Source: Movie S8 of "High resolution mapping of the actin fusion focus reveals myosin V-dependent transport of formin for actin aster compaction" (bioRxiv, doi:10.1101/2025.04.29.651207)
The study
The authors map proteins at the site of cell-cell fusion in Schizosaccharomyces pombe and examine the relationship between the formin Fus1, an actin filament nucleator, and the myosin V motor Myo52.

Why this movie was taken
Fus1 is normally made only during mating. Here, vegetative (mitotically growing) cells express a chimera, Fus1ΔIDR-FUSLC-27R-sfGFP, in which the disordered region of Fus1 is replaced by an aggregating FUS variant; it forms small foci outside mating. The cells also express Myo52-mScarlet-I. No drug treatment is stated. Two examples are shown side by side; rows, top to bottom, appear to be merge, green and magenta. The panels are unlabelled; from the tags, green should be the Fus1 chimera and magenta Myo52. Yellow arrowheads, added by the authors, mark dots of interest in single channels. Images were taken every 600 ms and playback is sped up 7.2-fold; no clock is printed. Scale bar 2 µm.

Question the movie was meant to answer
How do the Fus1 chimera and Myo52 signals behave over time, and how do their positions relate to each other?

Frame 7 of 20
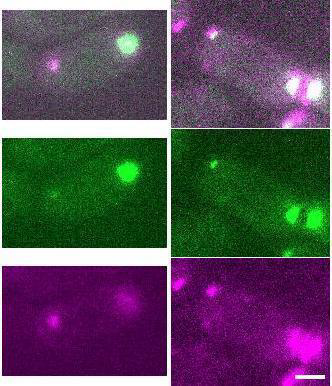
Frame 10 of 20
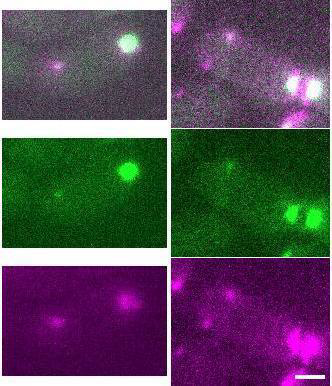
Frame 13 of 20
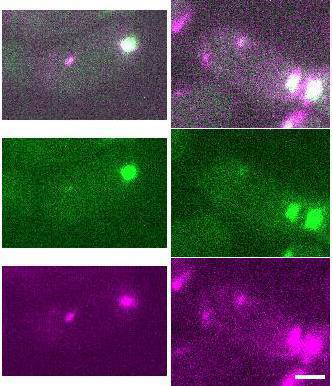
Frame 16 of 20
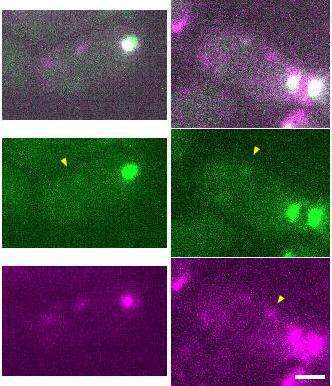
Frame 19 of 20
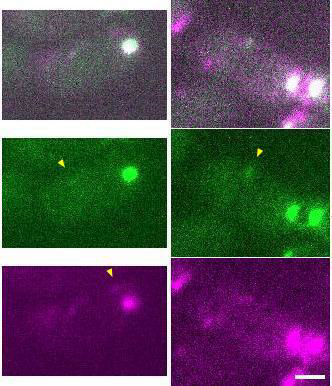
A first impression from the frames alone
Small Fus1 clusters co-travel with Myo52, then stall while Myo52 goes on ahead. Seen: paired signals run together (frames 7-13 in the second example, about 9-15 in the first). Myo52 then appears ahead of a lagging Fus1 dot (frames 15-17 in the second, 18-20 in the first). Established: formins stay on barbed ends and myosin V walks toward them. Inference: Myo52 can carry a Fus1 cluster as cargo and release it, so the formin is not only the source of the motor's track. The repeat in two cells helps, but the authors chose both examples.

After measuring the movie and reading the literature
Motor carries a formin cluster, then splits off
In two of two yeast cells shown, a motor protein and a small cluster of an actin-building protein travel together, then the cluster stalls while a dot of the motor runs on ahead, something the authors themselves already describe and picture.

What cannot be tested here comes first. The movie has no actin marker, no motor perturbation and no vesicle marker, and the authors chose both cells. It shows who travels with whom, not why.

The event is real in two of two cells, clearly in one. In the second cell a small Fus1 dot and a Myo52 dot leave the cell end together at 0.53 and 0.62 µm/s, peaks within 0.3 µm. Fus1 then nearly stops, and a Myo52-only dot runs on at about 1.7 µm/s to 2.9 µm ahead, with no green. It traces back to the Fus1 dot, where Myo52 falls from 71-54 to about 25 and stays low while green recovers. No other frame has a comparable Myo52 peak on that path.

The first cell is weaker. The pair moves at 0.52 µm/s and a faint Myo52 dot ends 3.1 µm ahead. But both colours fade together beforehand, so defocus may contribute, and the Fus1 dot is next seen 0.4 µm further back with Myo52 on it again.

So 'co-travel, then stall while Myo52 goes ahead' stands. 'Release' is too strong. Some Myo52 stays with Fus1 in both cells, and in the second cell faint Myo52 dots already lay on the path ahead, so the leader could be vesicle-bound motor passing on. I put its being the former carrier at about 45%.

Searching the other movies the same way finds the split again in S7 (nine consecutive frames) and not in S4, S9 or six S5 panels, though bright clusters make the test blind in some. One S5 cluster reverses without losing its Myo52, so reversal does not imply motor loss.

Myo52-driven transport on a track reaching ahead is the best explanation, but its support comes from the paper's LatA, Myo52-depletion and LifeAct experiments and co-immunoprecipitation. The FH2 mutant does not decide, because Myo52 is lost too.

The finding is already in the preprint: Results text, Figure 5D and the S8 legend describe exactly this divergence and call Fus1 a Myo52 cargo on pre-existing cables built by other Fus1 or by For3 or Cdc12. What I did not find stated is speed. Three of three leaving dots (about 1.1-1.75 µm/s) outrun all eight cluster runs I could measure (0.30-0.82), near the published 1.2 µm/s for Myo52 cargo. That is a small, selected sample, and a lead only.

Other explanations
(1) The dot ahead is other Myo52 (vesicle-bound or merely parked at Fus1), not its carrier: about 45%. For: its speed is near the 1.2 µm/s of Myo52 cargo dots; faint earlier dots on the path. Against: Myo52 on Fus1 more than halves as it leaves (second example only). Needs vesicle co-label or photoconversion; cannot be run here. (2) Fus1 self-propels by actin assembly with Myo52 following: about 10%. For: some tracks persist without Myo52; the FH2 mutant K1112A has very few tracks. Against: strong loss on Myo52 depletion; K1112A also loses Myo52, so does not separate them. (3) Channel lag or bleed-through: under 3% for the split; lag gives about 0.1 µm against gaps of 0.9-3.1 µm. It may explain small co-travel offsets. (4) Defocus: possible contributor in the first example, not the second.

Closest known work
Nearest: the source preprint itself (read; same movie and conclusion). Nearest independent paper opened: PMC9671092 (passages): Fus1 in interphase cells forms foci recruiting Myo52, LatA displaces Myo52; no Fus1 transport in the passages read. PMC3386988 (opened, passages): exocyst dots moved by Myo52 at about 1.2 µm/s; same motor, other cargo. PMC5021521 (opened, passages): myosin V tail binds Spir, linking Spir-FMN2 to Rab11 vesicles; motor tied to a formin complex, no split. PMC5409535 title/abstract only. Left as new: only unreported speeds (see novel case).

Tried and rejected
Arrowhead artefact, channel lag and path noise (rejected for the second example). Sideways control kymograph: no matching diagonal. Clean release rejected: Myo52 stays on Fus1 in 2 of 2. A special link between slipping back and motor loss rejected: an S5 cluster (fourth panel) goes forward and back with no split, Myo52 staying on it. Automated S5 speeds in panels 5-6 rejected as mistracks.

